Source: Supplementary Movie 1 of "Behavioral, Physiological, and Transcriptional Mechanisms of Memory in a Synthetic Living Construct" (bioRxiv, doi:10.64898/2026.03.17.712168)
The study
The authors make basal Xenobots, roughly spherical bodies that form from pieces of Xenopus laevis embryonic ectoderm (animal caps) and move by surface cilia, with no nerves or muscles. They test what chemical stimuli do to them.

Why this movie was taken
It is the first behavioural test of embryo extract, a homogenate of stage 8/9 Xenopus embryos added to the medium near the Xenobot. Day-7 Xenobots in 0.75X MMR were filmed through a dissecting microscope, with no fluorescent marker, so colour reports nothing specific. Three labelled panels, left to right: "Before extract stimulus", "During extract stimulus", "After extract washout". The paper says a non-motile Xenobot was placed beside the motile one as a control for passive displacement; no label says which body is which, or in which panels both should be seen. The methods give one frame every 2 s, played so that 1 s of movie is 1 min of real time; whether this file keeps that rate is unsure. No clock or scale bar is visible in the frames seen.

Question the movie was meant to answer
How does a Xenobot move before, during and after exposure to embryo extract, and could any movement be passive?

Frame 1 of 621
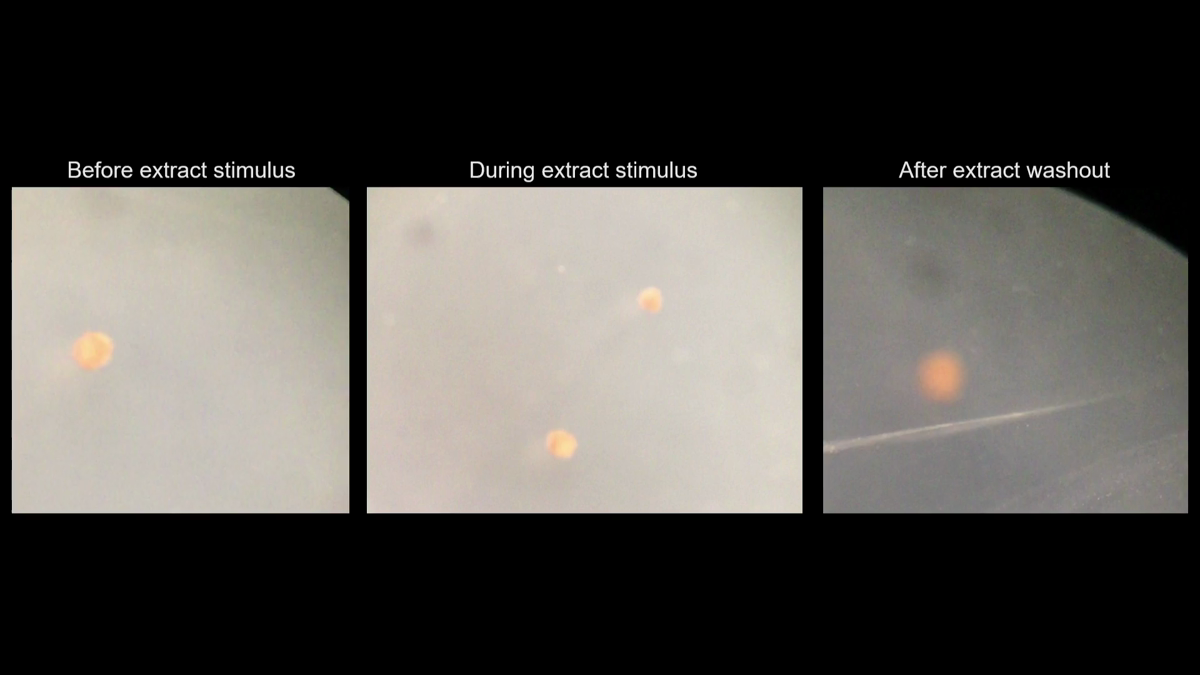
Each Xenobot is a ball of embryonic frog skin, made when a piece of animal cap rounds up, heals and differentiates into a mucociliary epidermis without nerve or muscle. In Xenopus epidermis generally, multiciliated cells beat tufts of motile cilia, secretory cells supply mucus and serotonin, ionocytes support the epithelium, and yolk stored in the cells supplies energy. Thrust summed over the whole surface moves the body, so uneven placement or alignment of ciliated cells tends to curve its path. At this scale drag overwhelms inertia, and a body whose cilia stop should halt almost at once unless the fluid carries it.

The experiment asks whether molecules from homogenized embryos change this movement, perhaps through surface receptors that alter ciliary beating, though that route is a guess. A non-motile neighbour would report drift, since a current should carry both bodies.

At the start, the bodies are compact and rounded, consistent with healed tissue. One is visible before extract, two during exposure and one after washout, so only the middle panel currently offers a side-by-side comparison, and nothing yet tells which body is motile. The washout body is out of focus, so its surface condition cannot be judged. Cilia are unresolved, and a single frame cannot show whether any body is swimming.

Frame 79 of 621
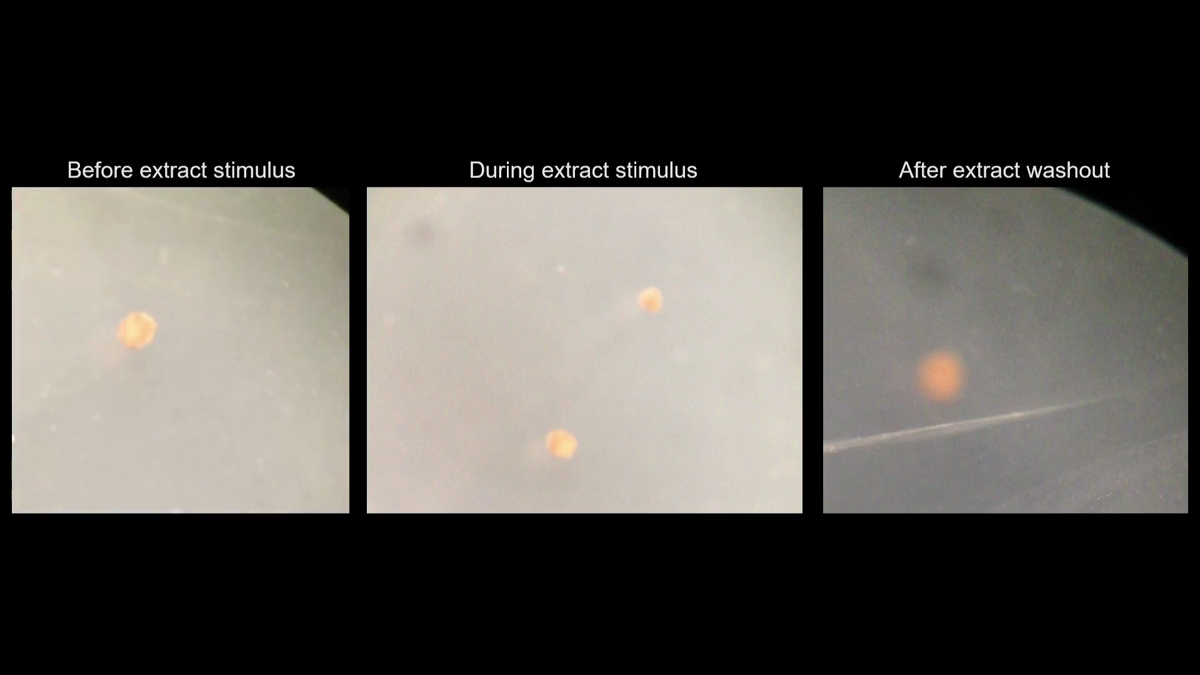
Before extract, the Xenobot is swimming, and its path curves into a clockwise loop about three body diameters wide. Its image is identical for the first few frames, so the clip is probably held before it starts; the body then circles most of the way around, and is about 1.3 diameters from where it began. Its faceted outline changes as it goes, so it is probably rotating as well as translating. Unbalanced ciliary thrust, stronger or differently aligned on one flank, could produce a steady turn without any steering signal.

Small specks hold roughly the same positions while the body passes. They may be stuck to the floor or lie on the optics, though, so they exclude neither dish movement nor a circulating current, and no control body is visible here.

The two bodies in the extract clip and the one after washout have not moved. That could mean ciliary propulsion is suppressed or balanced, but both panels look so unchanged that they may be held stills, so I would not yet credit the extract.

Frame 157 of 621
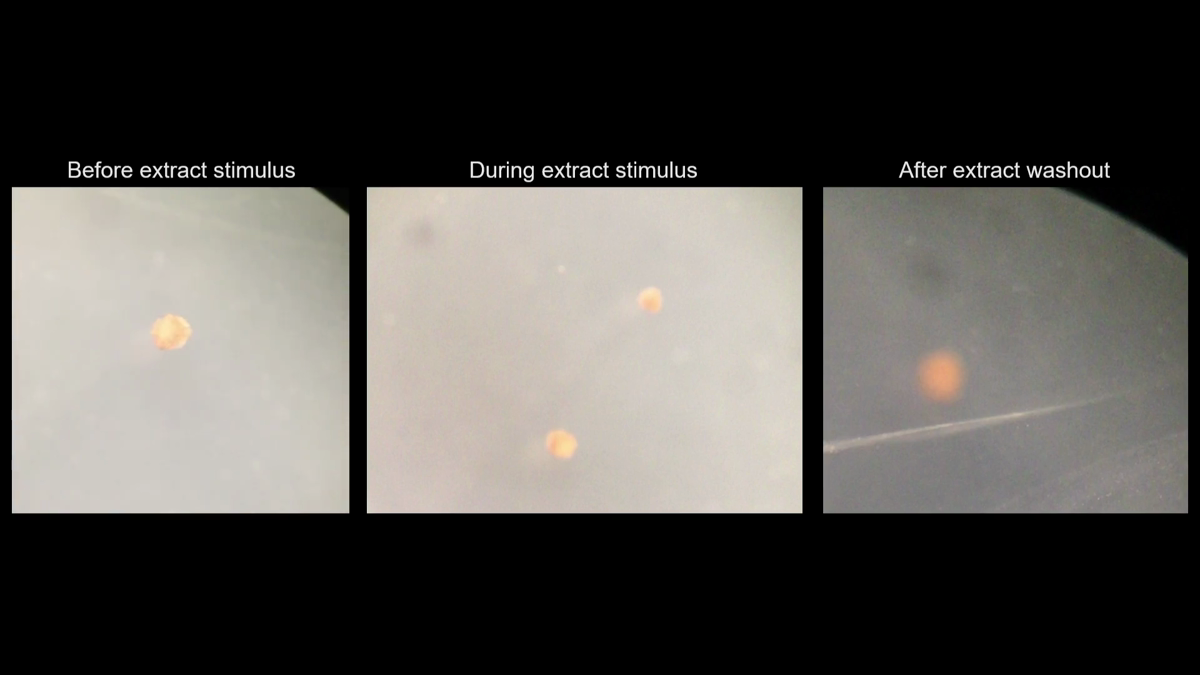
The Xenobot is still swimming in a near-circle before extract, and the repetition makes a fixed imbalance of ciliary thrust more likely than a chance turn. It turns clockwise through a full circle in about 75 frames, again about three body diameters wide, yet ends about one diameter from where this interval began, because the loop as a whole has shifted toward the field edge. It never stops or reverses. It covers between eight and nine body diameters, and is about one and a half times as fast along the far arc as on the return.

Multiciliated cells hold fixed places in a healed epithelium, so uneven coverage or alignment could keep producing the same turn for as long as they beat. The lit facets and outline keep changing, consistent with the body turning as it travels. The sideways shift of the loop needs something more: a weak current carrying the swimmer, or thrust that is not quite the same all the way round. A steady eddy could also carry a passive body in circles, and without a drifting neighbour this panel cannot exclude that.

The bodies in the extract clip and after washout are again unchanged, so still probably held images, and they say nothing yet about a response to extract.

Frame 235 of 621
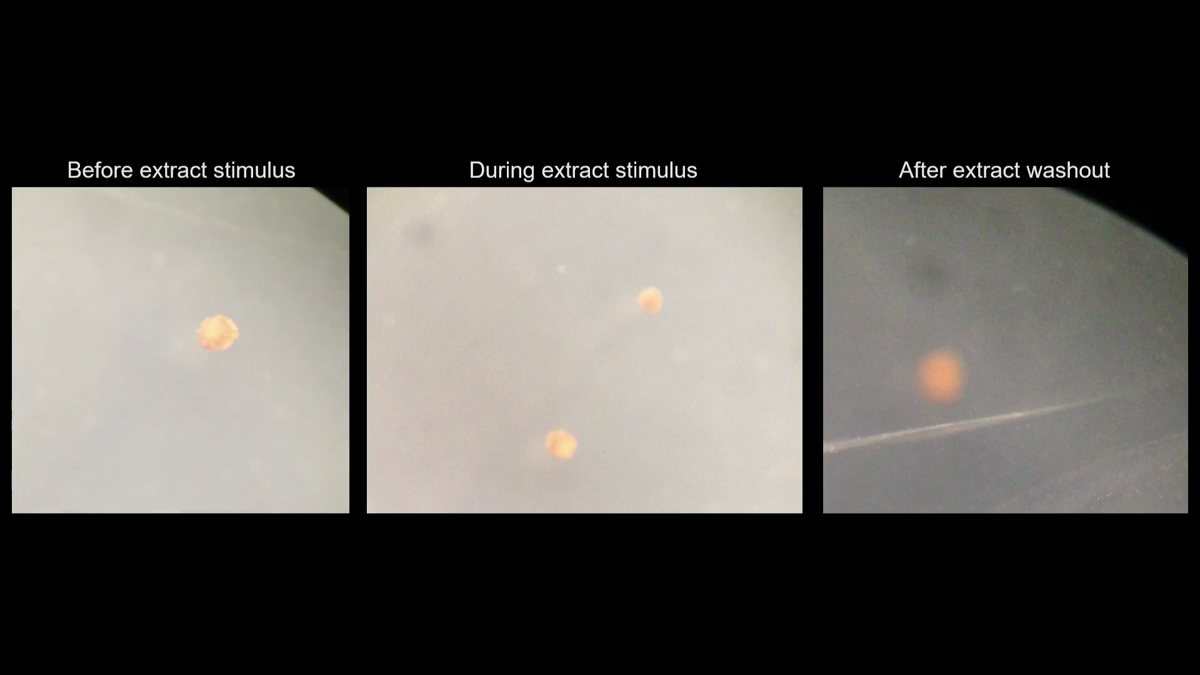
The Xenobot before extract keeps swimming the same kind of loop, so whatever drives its turn is stable. It turns clockwise through a third full circle in about 78 frames without stopping or reversing, covering about nine diameters on a loop slightly wider than the last. It again fails to close the loop, ending a little over one diameter away, because the whole loop keeps shifting the same way, toward the field edge.

It is again fastest along the far arc and slows on the return. Steady asymmetric ciliary thrust explains the turn but neither the shift nor a speed change recurring at the same heading. A weak background current of about a fifth of the swimming pace would explain both, helping the body on one side of the loop and opposing it on the other; thrust or floor contact that varies as the body rotates could do the same. Its outline now resembles that at the start of the interval, when its heading was similar, which hints that the body turns about once per loop, with the same flank leading.

The extract and washout bodies remain unchanged, so they still offer no test of the stimulus.

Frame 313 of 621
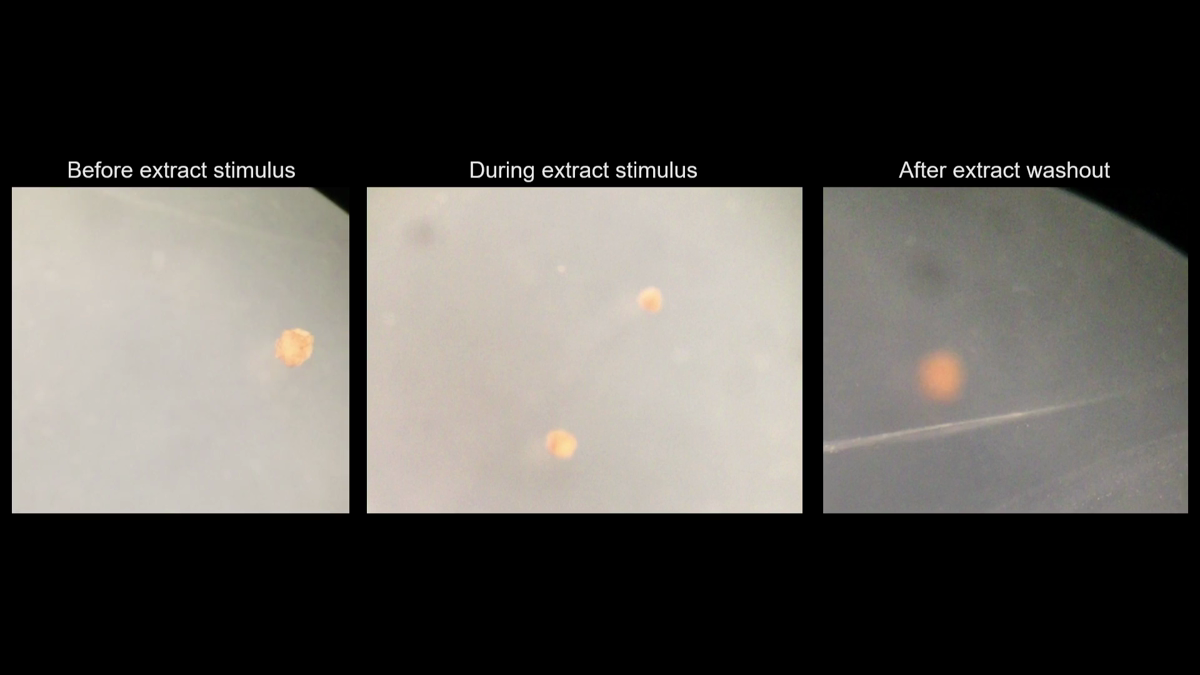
The Xenobot before extract is on its fourth clockwise loop, so the asymmetry in its propulsion persists, but the loops are gradually widening, from about three body diameters at first to nearly four now. It covers about nine diameters with no loss of overall pace, and ends two diameters from where the interval began as the loop shifts farther toward the field edge. The speed cycle recurs too, fastest along the far arc and about 40% slower on the return, which again fits a weak drift or orientation-dependent thrust added to a steady turn.

This widening, with no extract yet shown, means a looser curve later need not be a response to the stimulus. Flatter placement on the floor, a slow change in the balance of thrust, or drift could each open the path.

The body turns about three quarters of this circle and is then identical in every detail for the last few frames. Because drag would stop a body whose cilia failed, arrest is conceivable, but a held final image fits better.

The extract and washout bodies remain unchanged.

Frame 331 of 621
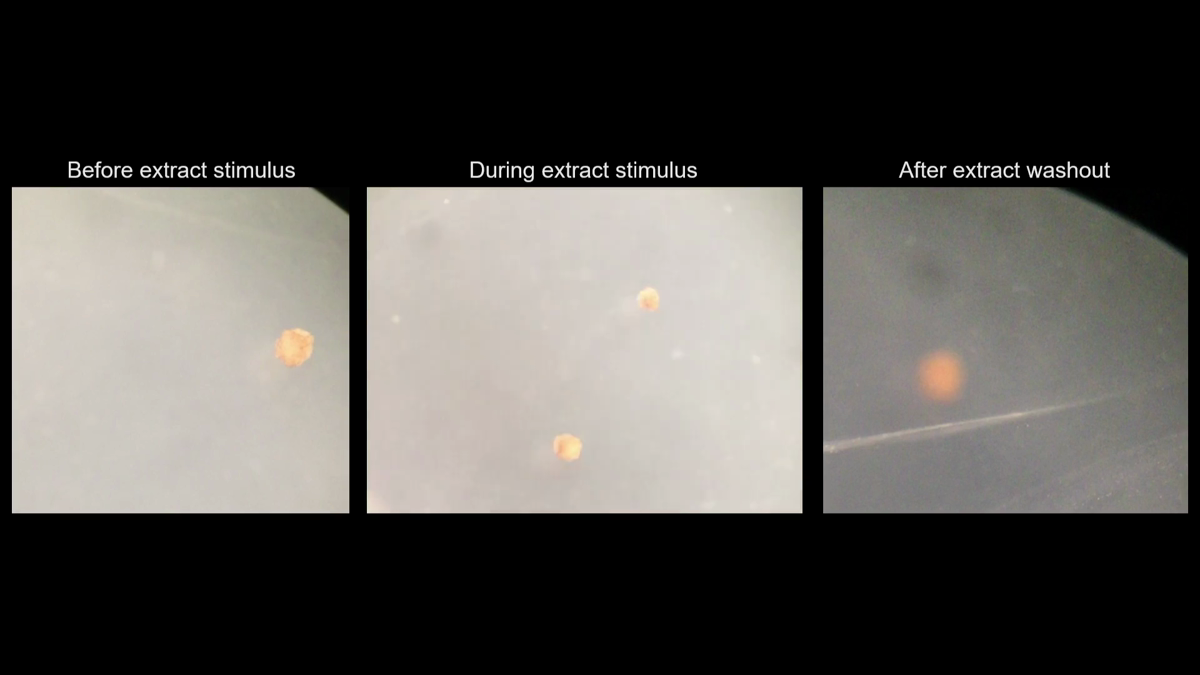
The Xenobots in the extract clip can now be assessed, because their recording has begun: specks and both body surfaces come into focus after a long unchanged stretch, so the earlier stillness was indeed a held image and not ciliary suppression. Both bodies remain compact, with faceted but unbroken outlines, so their epithelium shows no gross damage. The upper body is about a fifth smaller across than the lower one. No extract is visible yet, so despite the panel's label this may still be baseline.

The lower body shifts by about a quarter of its diameter while the upper one hardly moves, which could be the first sign of ciliary swimming. However, the shift coincides with refocusing, and a speck on the lower body's side of the field is displaced similarly, so I would not yet name either body as motile or rule out passive movement.

The body before extract is still frozen, as expected if its clip has ended. The washout body remains unchanged and presumably held.

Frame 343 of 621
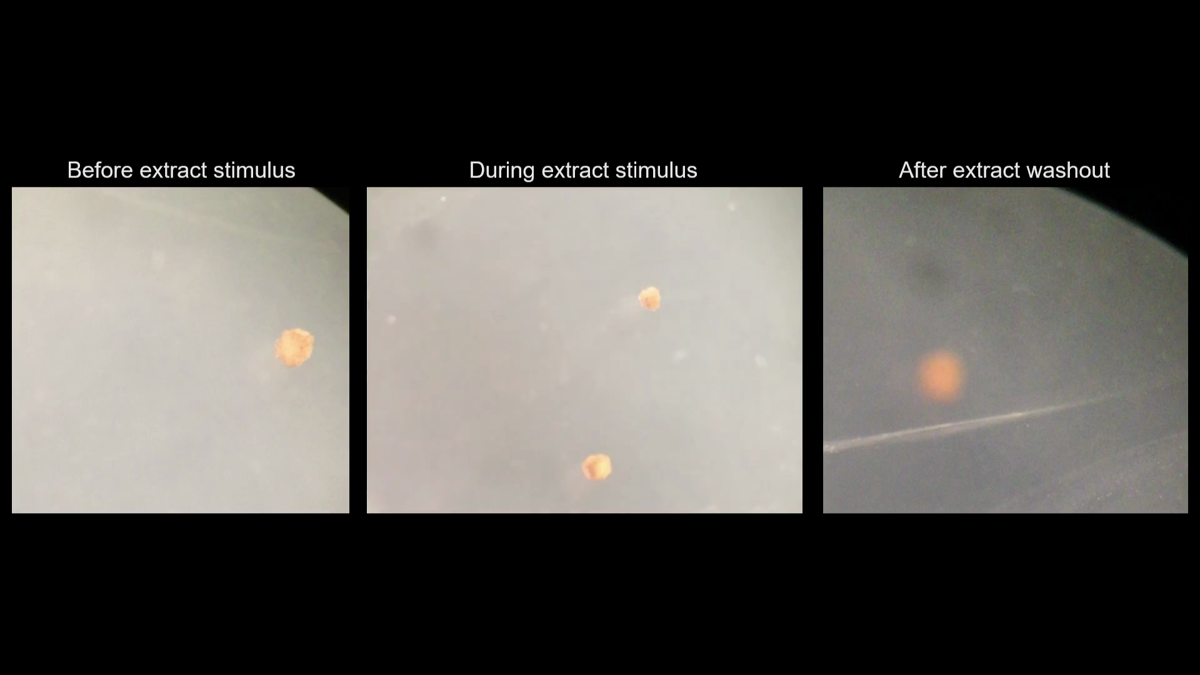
The lower Xenobot is now swimming, moving steadily away from the upper one, so its ciliary propulsion is working in this clip. No extract is visible yet, so this may be baseline swimming rather than swimming in extract. It travels about one and a third body diameters while its neighbour stays in place. That resolves my doubt at frame 331: the lower body is the motile one and the upper is probably the non-motile control. A current sweeping the whole field should have carried both, although a local flow, or a control stuck to the floor, is not excluded. Specks shift only slightly as focus changes, too little to explain the displacement.

Its pace in body diameters per frame is close to that of the first clip, if the clips share a frame rate. Its path is only gently curved so far, where the earlier loop would have turned it by roughly 45 degrees over this distance, but refocusing jitters the track and this stretch is too short to claim a change in the balance of thrust.

The bodies before extract and after washout remain still.

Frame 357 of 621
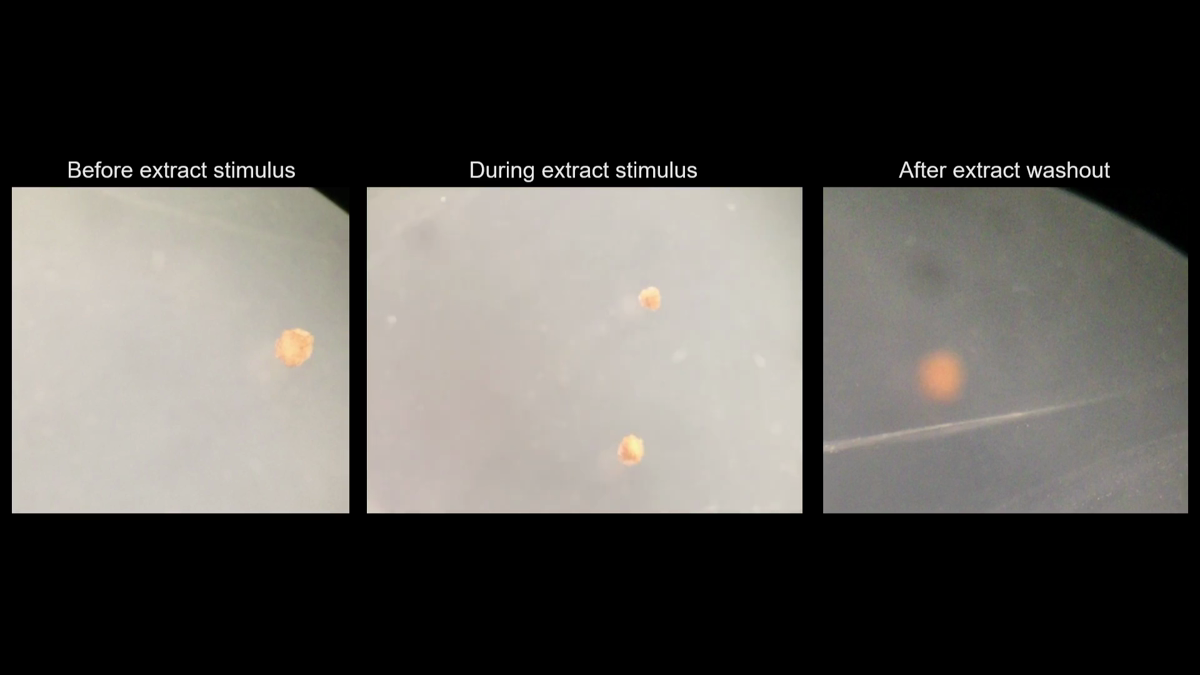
The motile Xenobot keeps swimming, still with no extract in view, but its path now curves, so the straighter run I noted at frame 343 was brief. It covers about one and a half body diameters while its heading swings roughly 50 to 60 degrees counterclockwise, bringing it nearer the stationary control. That is at least as tight as the first clip's loops but turns the opposite way. Its pace stays even through the turn, about a tenth of a diameter per frame, and its facets shift as though the body rotates with its heading.

Net ciliary thrust is probably now stronger on the other flank as seen from above. A body resting on its opposite side would reverse its turn with no ciliary change, and handling between clips could flip it; it could also be a different individual, or a view mirrored by the optics. The arc is still short.

The control stays put, which still argues against whole-field drift. The other two panels remain unchanged.

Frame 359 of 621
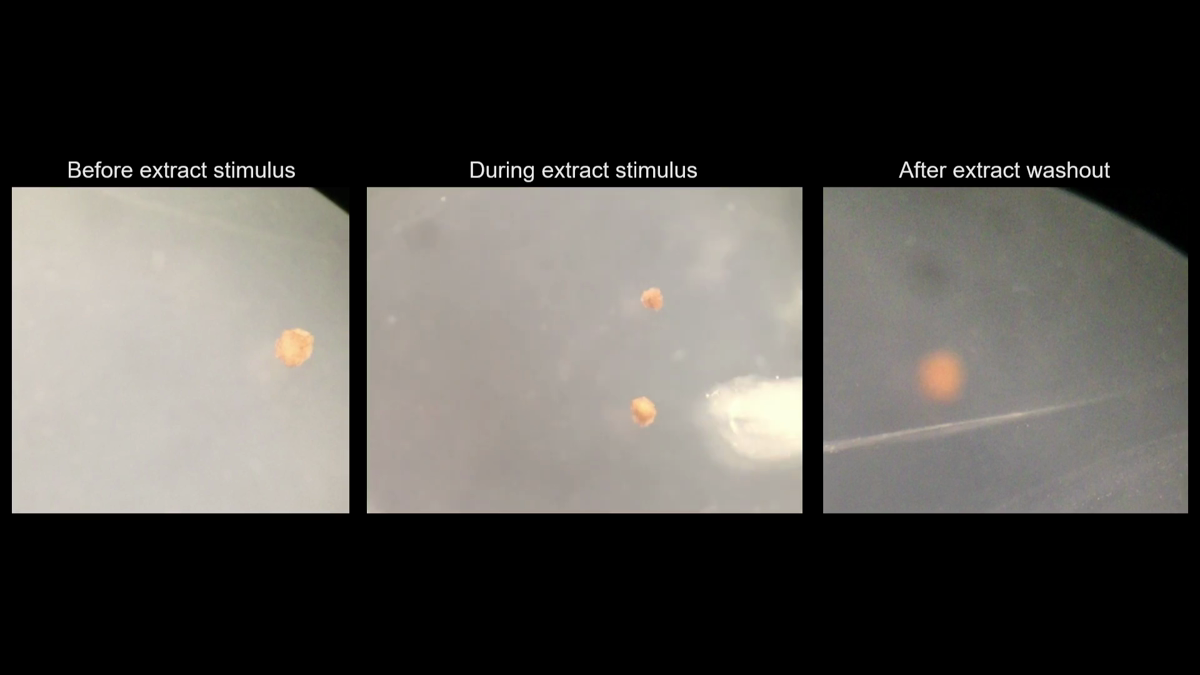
Extract has now been delivered: a large pale mass, probably cloudy homogenate, has appeared about two body diameters from the motile Xenobot, and thin wisps of the same cloudiness already lie near and beyond the control. The swimming and reversed turn seen up to frame 357 therefore probably preceded exposure, and are best read as this clip's baseline.

The motile Xenobot is about one and a half diameters closer to the control, roughly seven times its recent pace. It has probably not sped up this much through its cilia. Lost or cut time during pipetting would explain the jump, since the new position continues its existing turn and the wisps have already had time to spread. A push from fluid is possible, but the body went mostly across the line from the mass rather than away from it. The control shifted only about a tenth of a diameter, so no strong flow displaced it.

No response to the extract can be claimed yet. Both bodies remain intact, and the other panels are unchanged.

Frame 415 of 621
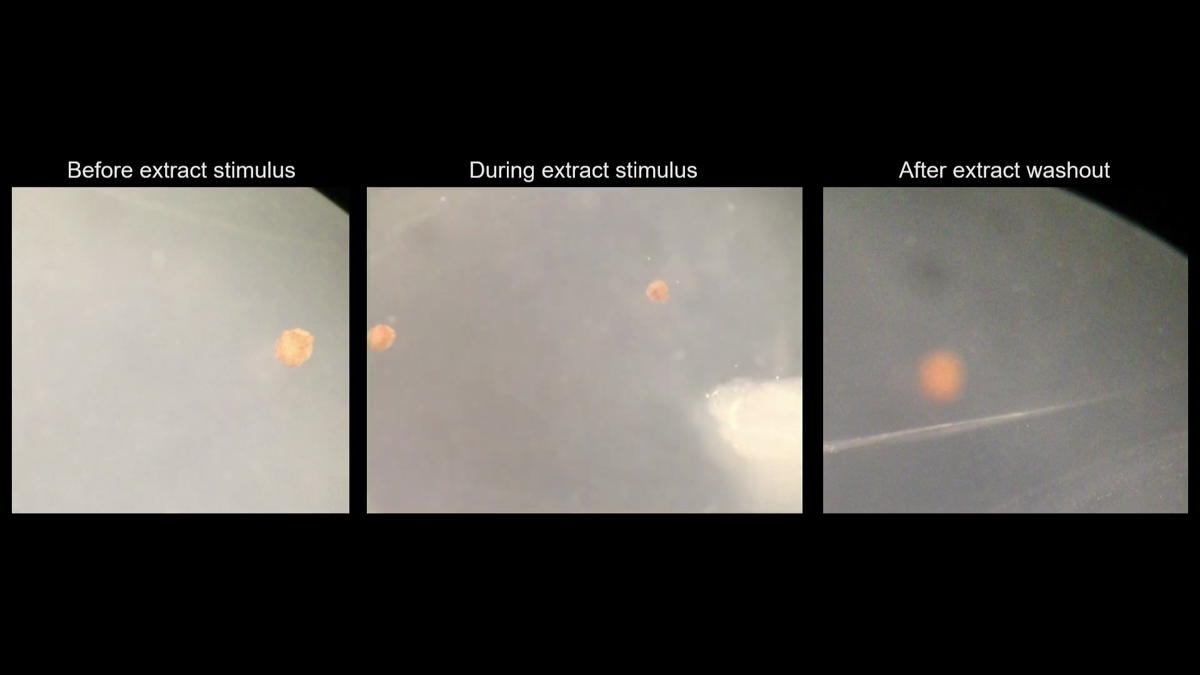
The motile Xenobot is swimming away from the extract, faster and straighter than before delivery. It covers 11 to 12 body diameters, passing no closer than three diameters from the control to reach the far edge of view, at nearly twice its earlier pace in this clip. It speeds up partway, as its counterclockwise turn of about 90 degrees gradually loosens. Stronger or better coordinated ciliary thrust could explain both changes, perhaps triggered by dissolved molecules from the homogenate, but an altered recording rate after the cut could mimic the speed increase, though not the straightening. The heading away continues a turn already under way, so avoidance is not shown.

The fluid is not still. A cloudy wisp between the control and the mass first streams at about twice the swimmer's pace, but toward the mass while the swimmer heads the other way, and it has almost stopped by about frame 375. The swimmer reaches its fastest pace after that, so this current did not carry it and active swimming is the better reading. The control shifts by only about half its own diameter even while fluid beside it moves, so it may be partly stuck and is an imperfect drift sensor.

The pale mass stays put while its diffuse margin spreads on the side away from the bodies, as deposited homogenate would. Dissolved extract could reach farther than the visible cloud.

The other two panels are unchanged.

